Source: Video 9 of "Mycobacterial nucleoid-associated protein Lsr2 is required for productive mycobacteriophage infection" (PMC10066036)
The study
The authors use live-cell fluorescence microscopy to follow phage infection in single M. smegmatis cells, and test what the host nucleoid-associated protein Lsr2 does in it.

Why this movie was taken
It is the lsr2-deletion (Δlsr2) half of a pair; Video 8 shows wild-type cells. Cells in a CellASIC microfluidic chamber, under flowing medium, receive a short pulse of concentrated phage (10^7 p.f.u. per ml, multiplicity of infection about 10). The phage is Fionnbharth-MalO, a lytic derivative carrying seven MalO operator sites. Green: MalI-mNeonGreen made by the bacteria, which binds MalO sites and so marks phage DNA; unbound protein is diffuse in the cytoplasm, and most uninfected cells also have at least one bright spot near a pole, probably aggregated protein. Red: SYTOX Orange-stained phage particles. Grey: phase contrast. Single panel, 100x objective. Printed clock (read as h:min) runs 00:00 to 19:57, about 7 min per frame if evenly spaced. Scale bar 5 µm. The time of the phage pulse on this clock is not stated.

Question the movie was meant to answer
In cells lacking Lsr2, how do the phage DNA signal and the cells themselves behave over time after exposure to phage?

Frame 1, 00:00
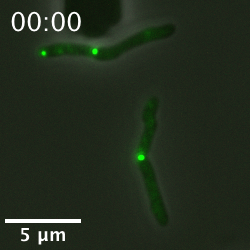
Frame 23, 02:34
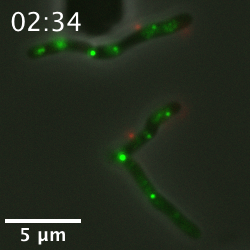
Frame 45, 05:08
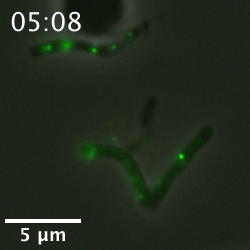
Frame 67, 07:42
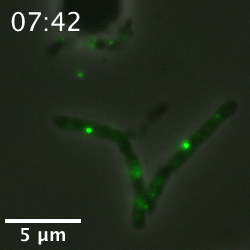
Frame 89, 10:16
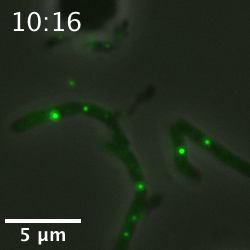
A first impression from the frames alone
The surviving founder gains a mobile focus next to its only stained particle, and both daughters later carry foci. Seen: at 00:00 this cell has only the bright spot at the bend. By 00:28 a second MalI-mNeonGreen focus lies close to a weak stained particle. A compact focus is then seen at changing positions along the cell (01:38-03:23). By 03:58 there is one focus on each side of the fold, and by 05:36 at least three across the two daughters. Inference: this could be an injected genome that did not run straight to lysis, was copied slowly and was passed to both daughters. A lytic derivative is not expected to persist this way. If real, a stalled carrier state without Lsr2 would link this one adsorption to the later deaths. The notes treated the focus as an undecided mobile spot. A mobile aggregate is the main alternative, and continuity between sampled frames is not proven.

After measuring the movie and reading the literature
Survivor's moving green spot is probably protein clump
In the one bacterium that founded the survivors, a moving green spot looked like injected phage DNA, but a matching spot was there before any phage was visible and similar spots move in cells of another movie before phage arrives, so clumped reporter protein is the likelier explanation, although no phage-free control exists to prove it.

The deciding control does not exist here: no movie shows Δlsr2 reporter cells without phage, or with phage lacking MalO. What follows concerns one founder cell.

The question is whether this cell, ancestor of the survivors, carried a stalled phage genome. Most of what the first reader saw is there. A weak particle appears at 00:28 with a green focus 0.88 µm away. A compact focus is followable from frame 13/14 to 49, and both arms later carry foci.

The timing that suggested injection fails. At 00:14 an equal-strength focus sits in nearly the same place, before any stained particle is detected. The frame-5 focus is gone in frame 6, so it cannot be joined to the later one. The bend aggregate itself appears to make a 1.5 µm excursion. The left-arm focus is picked up separately while the tracked focus is in the right arm.

Stained phage often brings dye into the cell. In the founder, interior red never rose more than 0.3 units over its pre-phage level. Away from particles it rose 25 in the upper sister and 29 in the top-left cell. This test is not decisive: the top-right cell plainly replicated phage and lysed, yet the half away from its particles rose by only 1.8. A weak release in the founder could be missed, and unstained phage would be invisible.

Other cells show that such foci need no visible phage. Both other MalI movies, wild type, have several bright foci in every pre-phage frame. In one of them a bright focus moves 0.9 and 1.2 µm in single frames before phage arrives, and later a new focus brightens from 39 to 137 in two frames near cells without a particle. The single genuine infection there disperses and multiplies by frame 24; the founder's focus stays compact while the cell grows.

The best reading, about 70%, is mobile reporter aggregates without productive injection. That the focus is protein is inferred. A persistent genome of any origin is under 20%, and the specific inherited-carrier case about 10%.

The paper uses this movie in Fig. 4d. Arrows mark the founder's bend under 'Adsorption' and point towards the founder under 'Reduced phage DNA replication'. It attributes polar foci to inclusion bodies; mobile ones are not mentioned in passages read. If the second arrow means this focus, that one example is weak, but the conclusion about Lsr2 rests on other data. Phage carrier cells are established for P22 with proper controls. What remains new is only a caution about one cell.

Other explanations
(a) Stalled genome from the visible particle, copied slowly and inherited (about 10%). For: proximity at 00:28; both arms later carry foci; replication is impaired in Δlsr2; dye test can be weak. Against: pre-phage focus; frame-5 focus lost in frame 6; second focus arises separately; no dye rise.
(b) Injection occurred but was aborted, and the tracked focus is an aggregate (about 12%). For: particle faded, cell survived. Against: no dye rise; fading is general.
(c) An unstained phage made the focus tracked from frame 13 (about 8%). For: it starts only after the pulse. Against: similar foci in S7 cells with no visible particle, though unstained phage cannot be excluded there either.
(d) Noise or display artefact: rejected for the tracked focus; dips in frames 15, 30 and 37 look like defocus.

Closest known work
Nearest: PMC10066036, the source (passages opened): same movie, aggregates acknowledged. Left over here is only a caution: one pre-phage focus and the mobility of such foci, not discussed in the passages read.
PMC4697819 (passages opened): P22 carrier cells seen with ParB-GFP; polar episome kept by one daughter. Same idea as the proposal; different phage and host, with a P22-free control showing diffuse signal. Also shows reporter foci without the target site (pSLT).
PMC3573128 (passages opened): P22 carrier state, unintegrated chromosome inherited asymmetrically.
PMC2957392 (passages opened): over-produced fusion aggregates in E. coli; IbpA-YFP foci shuttle pole to pole. Similar mobile foci, different protein and host.
PMC10884832 (abstract only): mNeonGreen aggregates in C. elegans neurons.
Searches returned no mycobacterial carrier-state imaging.

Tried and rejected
- Interior dye as a decisive test of injection: downgraded. With particle surrounds excluded, 2 of 3 other Δlsr2 cells here show a cell-filling rise; the top-right cell, infected and lysed, rises only 1.8 in its half away from particles. My first top-right region missed its distal end and was re-measured in a check.
- Integer-median background in a check shifted frame 4 by about 1 in all four main-movie regions; replaced by mean background in a check.
- Earlier values of 37 and 22 included particle surrounds or used medians; the particle-excluded values are used now.
- Brightness: cannot separate genome from aggregate.
- Particle fading: cannot separate emptying from bleaching.
- Budding from the bend aggregate: unresolved, because it saturates and defocuses.
- Continuity from frame 5 to 13: not supported.
- S10, S11 and S1-S6 not opened; by their legends they carry no MalI reporter.

